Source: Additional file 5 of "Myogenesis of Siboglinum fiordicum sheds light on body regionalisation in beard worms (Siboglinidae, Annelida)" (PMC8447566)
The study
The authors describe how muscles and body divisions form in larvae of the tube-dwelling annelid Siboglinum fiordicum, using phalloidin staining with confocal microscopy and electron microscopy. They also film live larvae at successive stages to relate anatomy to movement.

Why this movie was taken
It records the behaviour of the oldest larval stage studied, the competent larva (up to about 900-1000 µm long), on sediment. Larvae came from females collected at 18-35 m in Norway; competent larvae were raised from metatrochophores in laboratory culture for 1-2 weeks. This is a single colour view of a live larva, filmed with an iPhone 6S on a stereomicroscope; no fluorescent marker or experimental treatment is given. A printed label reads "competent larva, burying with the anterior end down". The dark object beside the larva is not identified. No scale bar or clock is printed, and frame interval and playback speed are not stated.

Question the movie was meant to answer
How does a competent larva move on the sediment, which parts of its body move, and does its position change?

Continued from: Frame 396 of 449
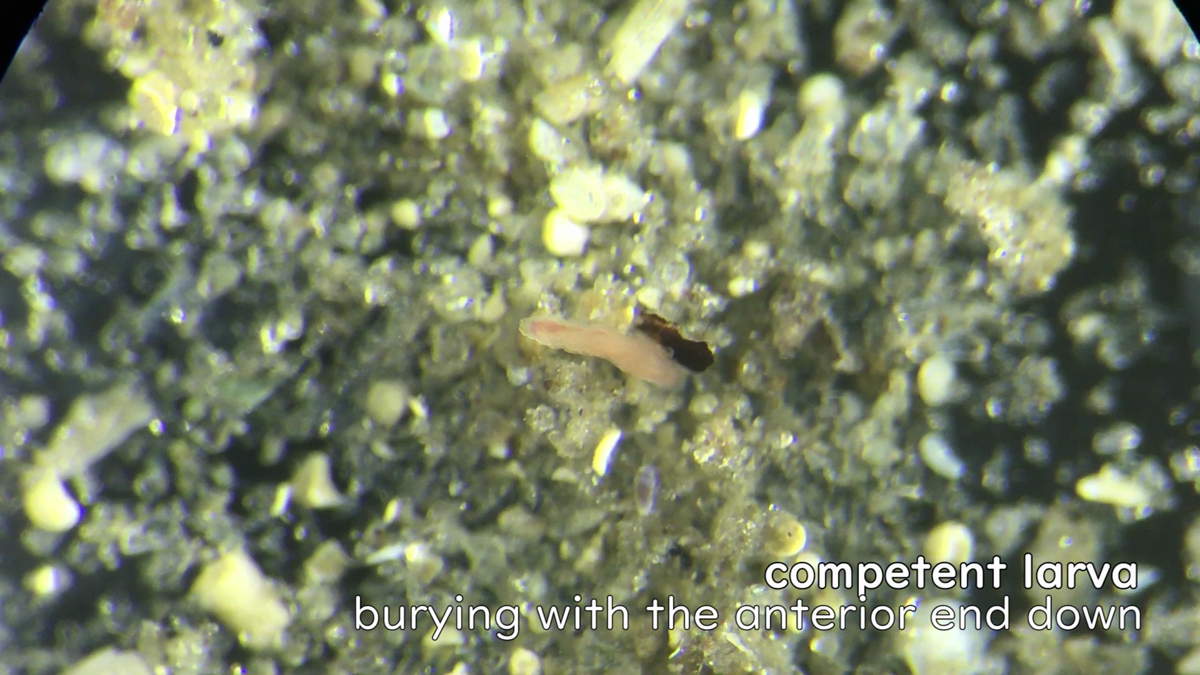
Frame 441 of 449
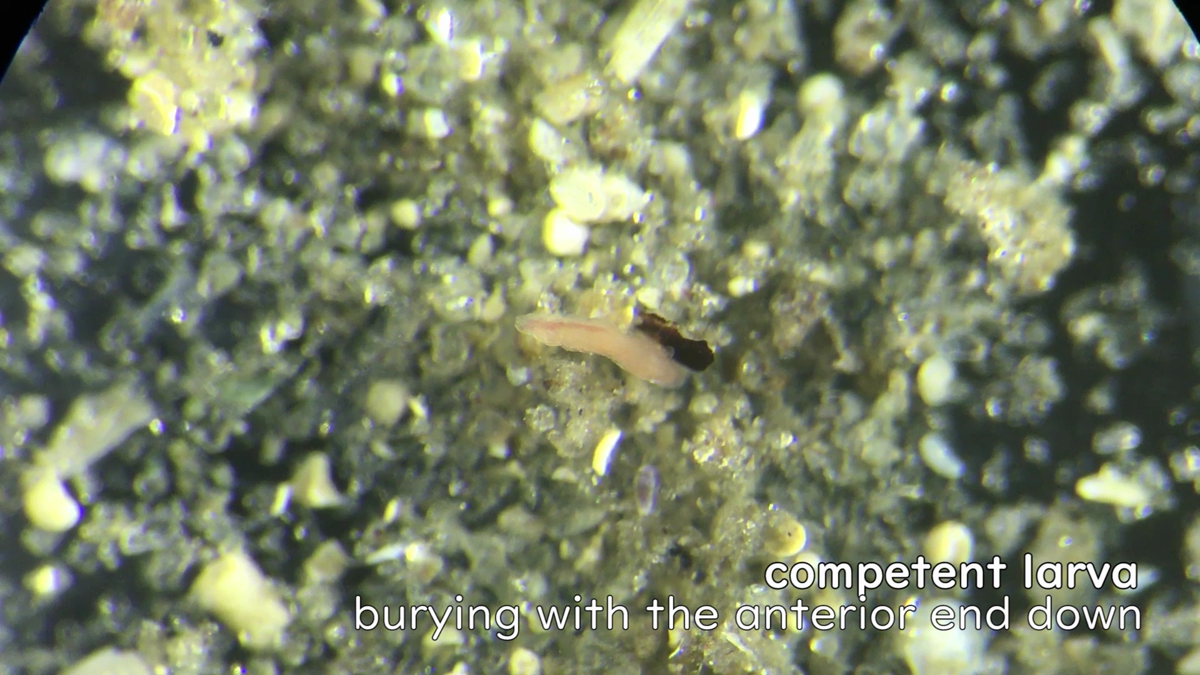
The larva shifts both ends slightly without starting a new pull. The clear tip gains about 2% of body length and moves a little toward the dark object's side. Meanwhile the far end, still at first, draws in by roughly 2%, rounds up, and then begins to ease back out. Because the two ends move the same way for a while, the body may be sliding slightly toward its free end, as a loosened grip would allow; local contraction at the far end, or a tilt, could give the same picture. The far end's pale rim is more clearly outlined than before, which argues against deeper sinking.

Just behind the tip the body becomes a little broader, and a rounded lobe stands out in front of the flank's standing notch. Longitudinal muscle may be shortening this region locally, but a slow roll would also change its width and edge.

The red patch gradually leaves the tip and becomes a narrower, continuous streak running farther back. Blood moving along a vessel would fit, as would a roll exposing a different stretch of it; the single, slow shift is not a heartbeat.

The larva has shortened and re-extended with little net travel. The far end may be a head, as the label implies, but it is not held rigidly, and its grip and any burial progress remain unseen.

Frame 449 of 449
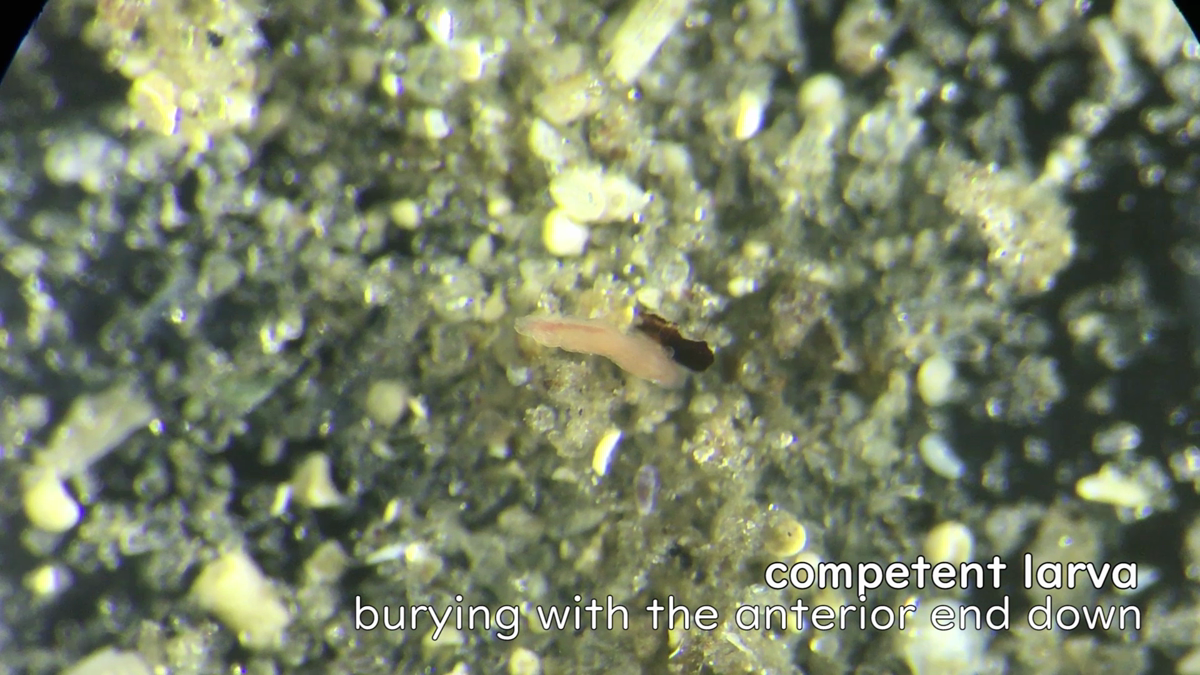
The larva ends the movie in its extended posture, with no new stroke over these eight frames. Its tip and its far end each ease outward by only about half a percent of body length, so the far end is recovering from its small retraction while the bend keeps its place beside the same grains and the dark object. The rounded lobe behind the tip persists without deepening or travelling, so the local contraction suggested last time has not grown into a pull. The red streak keeps its course, with no pulse.

Over the movie as a whole, the larva moves slowly and intermittently. Its reddish end and free trunk bend, shorten and re-extend, as expected of longitudinal and circular muscles working against internal fluid. The far end moves much less but does move: it drew in and pushed out again with the main contraction and once more, weakly, near the end. Net position hardly changes. That suits an effort to burrow with a partly hidden head, as the label implies, but the head, any grip by chaetae and lasting deeper entry were never directly visible.

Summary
The larva works as a muscular hydrostat: longitudinal muscle probably shortens, thickens and bends the trunk, and circular muscle slims and lengthens it against internal fluid. The muscles themselves are not visible, and cilia or passive recoil could contribute. Only frame numbers are available for timing; frames 1–90 are a title card, so the larva is seen only from frame 91.

From frame 91 the larva looked still but was drawing in its reddish tip very slowly, by just under 1% of body length at 106 and about 2% near 141. It then reversed, and by 196 the tip had pushed out by about 3% while the far end stayed put, so the body lengthened and did not travel. After about 231 the tip swung and withdrew, and by 261 the body was about 15% shorter and stouter. It was shortest near 285, roughly a quarter below its extended length. The far end drew in too, by about 3–4% by 275. It then pushed out again from about 280 to 306, before the free end began to re-extend. The free end lengthened until about 351–370 and nearly held by 396. Near 410–435 the far end drew in once more by about 2% and partly recovered by 449.

The final pose almost matches frame 91. This suits a cycle of shortening and re-extension in which both ends take part and the far, perhaps buried, end moves least.

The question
The movie answers this partly. The larva moves slowly and intermittently by bending, shortening and re-extending. The reddish end and free trunk do most of the moving: compare frame 105 (extended), 284 (shortest) and 449 (extended again). The far end moves by only a few percent of body length, but its out-stroke between 280 and 306, with the trunk still stout, is the most burrowing-like movement seen.

Net position hardly changes, because the tip finishes only 1–2% beyond its place in frame 91. No lasting crawling or clear sinking is visible. The label makes the less mobile far end the likely head, but its anatomy, grip and depth are not resolved. In this study's other films of competent larvae on sediment, the exposed end likewise bends, shortens and re-extends while the other end stays hidden. Ciliary gliding and tilting out of the plane cannot be excluded either.

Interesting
1. The far end re-extends before the free end does (280–306, then 295–351). Elongation may start at a buried head and pass along the trunk, as in burrowers that push the front forward while a widened region holds (PMC9923007). Confidence in the order is good, but in its meaning low, because the far end is blurred and tilt could contribute. Side-view filming in a thin sediment chamber, with and without debris like the dark object, would test for thrust and anchoring.

2. The red streak changes with body shape: it is a compact patch in the shortened larva (261–295) and a longer line after re-extension (449). Body-wall contraction may displace blood along a vessel. I am moderately confident of the association but less so of the cause, since the streak also changed while length barely did (106–151, 410–430) and rolling could hide part of the vessel. High-magnification filming from two angles, with the vessel tracked against body length, would test it.

3. The flank crumples into coarse wrinkles when the trunk shortens and bends (306) and smooths on extension (351), while one notch behind the tip persists in the extended frames (106, 151, 241, 441). The wrinkles may be body wall folding over shortened muscle, and the notch a boundary between body regions; confidence is moderate. Fixed premetamorphic larvae of this species about 800 µm long had lost recognisable longitudinal and circular muscle (PMC9613708), so phalloidin staining of a larva filmed shortening would show which muscles are still working.

